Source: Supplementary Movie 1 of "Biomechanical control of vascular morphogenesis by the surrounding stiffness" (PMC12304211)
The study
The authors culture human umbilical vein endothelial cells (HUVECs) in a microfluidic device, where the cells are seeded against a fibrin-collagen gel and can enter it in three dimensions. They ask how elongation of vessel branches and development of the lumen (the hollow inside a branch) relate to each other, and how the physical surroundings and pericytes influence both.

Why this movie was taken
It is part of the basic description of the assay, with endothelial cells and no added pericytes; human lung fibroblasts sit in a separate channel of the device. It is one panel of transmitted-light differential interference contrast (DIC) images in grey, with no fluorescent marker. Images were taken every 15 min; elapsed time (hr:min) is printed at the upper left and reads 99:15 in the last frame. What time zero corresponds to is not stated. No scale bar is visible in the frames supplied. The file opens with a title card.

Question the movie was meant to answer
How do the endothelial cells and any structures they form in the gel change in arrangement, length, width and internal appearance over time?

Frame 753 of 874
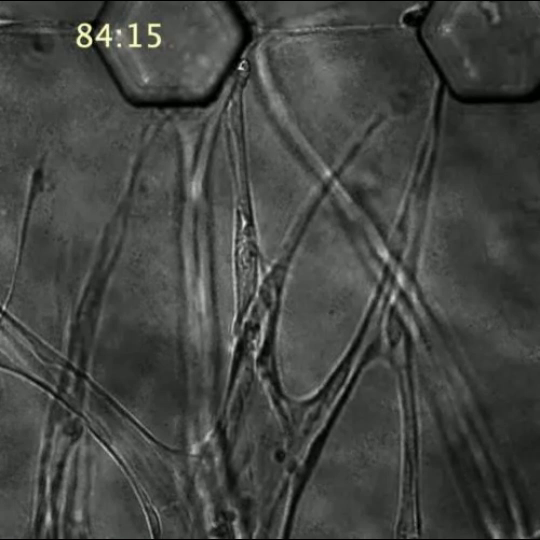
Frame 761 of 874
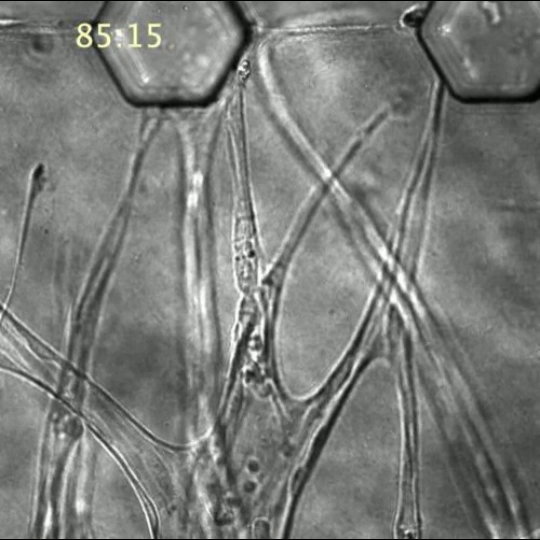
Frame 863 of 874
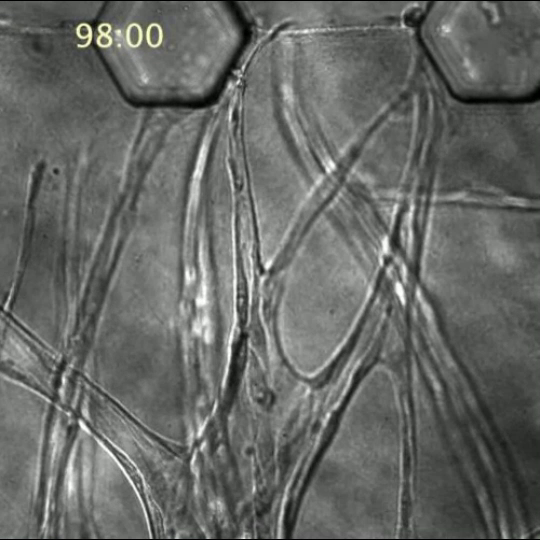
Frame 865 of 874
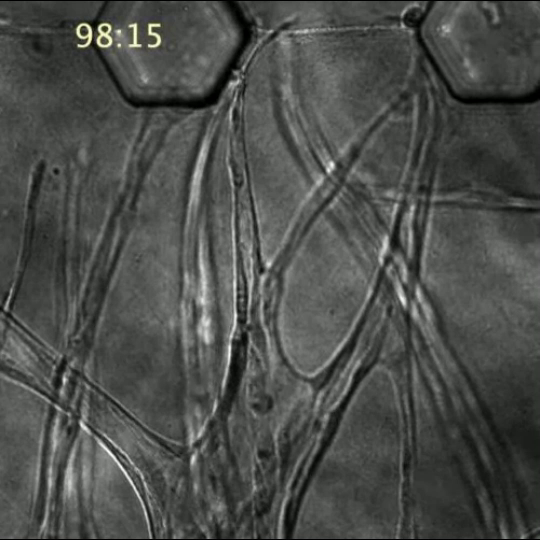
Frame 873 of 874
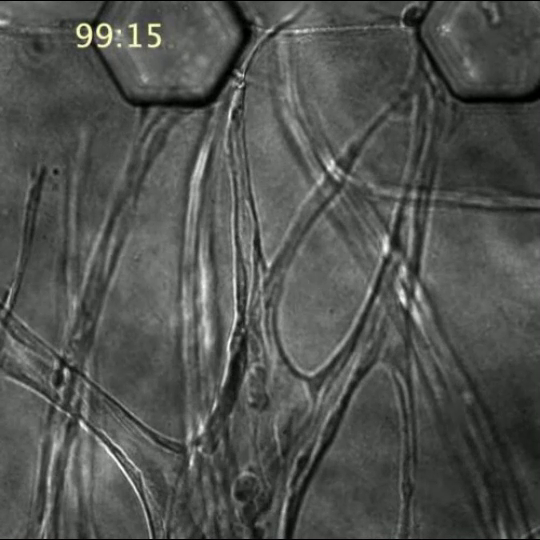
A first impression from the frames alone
The stalk's swelling may be a cell body travelling up a thin branch and restarting its tip. Seen: a granular swollen segment just above the fork at 84-85 h lies somewhat further up by 86:45-89:45 and lengthens into a spindle by 93 h. At 96:15 the stalk outlines cross as if two strands overlap, and from 98 h dark elongated bodies lie nearer the tip. The long-retracted tip sends out its new curved process from about 97:15. Inference: instead of an injured cell repairing itself, a follower cell may have entered the stalk, squeezed forward as a bulge, overtaken the old leader and become the new tip. Exchange of leader and follower cells is known in other sprouting systems. Here it would explain how a thinning branch is rescued. Identity of the bulge across frames is not certain.

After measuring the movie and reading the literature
Swollen vessel segment barely moves before tip regrows
In one thin blood-vessel sprout a short segment swells and the withdrawn tip later regrows, but the swelling's front shifts only 8-14 micrometres and is still about 60 micrometres behind the tip when regrowth begins, so these unlabelled pictures do not show a cell travelling up the branch to become the new tip.

The decisive test cannot be run: this movie has no nuclear or membrane label, so no cell can be named. The proposal that a cell body travelled up the stalk, overtook the leader and restarted the tip rests on one branch and one event, and the tests that the pictures allow came out against it.

The swelling itself is real. From 84:15 a granular segment just above the fork widens from about 12 to 17 um by 87 h and narrows only partly afterwards. It begins beside an overexposed frame, but the pictures on either side match about as well as ordinary neighbours, so focus did not create it; the true refocus is at 80:00.

Travel is small. The dark cap at its front advances about 8 um by 89 h and about 14 um by 98 h, and the granules inside jitter and stay. Against this reading, a fainter dark edge rises further after 94 h and strand outlines cross at 94-96 h; its identity with the first cap is not established. The dark body near the tip at 98 h has forerunners there from 92 h and no path from the swelling.

The tip was withdrawing by about 80 h, before the swelling. It shows a stub at 94:45 and a long process from 97:00, running along two thin lines left by its own retraction. The foremost trace of the swelling is then about 60 um behind. Small features also run from tip to base at 81-84 h and 86-91 h.

The paper's single-cell labelling puts nuclei 58-205 um behind the cell front. A body this far back may already own the tip; equally, a follower could take over with its nucleus still behind. My reading, about 55%, is a cell body or lumen end swelling roughly in place while the front re-extends along its old track. That the swelling causes the restart is untested. Lumen expansion (about 18%) and leader replacement (about 15%) remain.

None of five other movies shows the sequence, but they are short. In this movie a second withdrawn tip, at far left, does not restart by 99 h. Fig. 1a stops at 79:30, and Supplementary Figs 2-4 do not show this branch later. The nearest opened paper, PMC6594931, already documents tip cells turning back and followers taking over in tracked aortic sprouts. What remains new is a single, unlabelled instance of regrowth along an abandoned track after a local swelling.

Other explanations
(1) Follower passes the leader and becomes the tip. For: crossing outlines at 94-96 h, backward features 81-91 h with later forward edges; exchange is known in sprouts. Against: no continuous path of the body, granules stay at about 230-260, forerunners of the tip body precede the crossing. About 15%; a follower could also front the tip while its nucleus stays behind, which the movie cannot test. (2) Lumen end or large vacuole expanding. For: dome-shaped cap across the bore at 85-88 h with clear space below; Supp. Fig. 2 shows both lumen patterns in DIC. Against: no lumen marker, granular content, and no lasting widening higher up in a check. About 18%; overlaps with the best explanation. (3) Dying cell or debris. For: jittering dark granules and granular bodies in the trunk at 85 h. Against: smooth outline, becomes a spindle, branch survives; no death marker. About 6%. (4) Division. Against: 5-6 h of swelling without a clear split; late bodies not traced to it. Tip-cell mitosis may keep its interphase shape. About 4%. (5) Focus or exposure artefact. Against: a check. About 2%.

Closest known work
Nearest opened: PMC6594931 (passages read): tracked nuclei in mouse aortic explant sprouts; a tip cell slows and turns back as a follower arrives, and the follower likely takes over. Same idea as the proposal; differs in having nuclear tracks, elongating branches, no swelling and no stalled tip. Left as new: only one unlabelled branch in which a swelling precedes regrowth of a withdrawn tip along its old track, with no exchange shown. PMC4654812 (passages read): models of tip overtaking; cites experimental intervals of about 3.7 h and 6-15 h. PMC12304211, the source: tip-cell movement stops with lumen expansion and can resume. PMC7619237 (passages read): endothelial division without rounding. PMC6863948 (listed by search, not opened): regrowth by new sprouts versus reuse of abandoned vessels.

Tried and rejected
Focus jump as cause of the swelling: rejected at 84 h, real refocus at 80 h. Drift: at most 1 px. Later widening higher up the stalk, stated in my first draft: withdrawn after a check. Texture measure and automatic dot tracking: uninformative or failed. Tip-near dark body as the arrived bulge: no path, earlier forerunners. Movie 2 kymograph: no travelling bulge seen, but with no positive case in hand this is not a tested control.

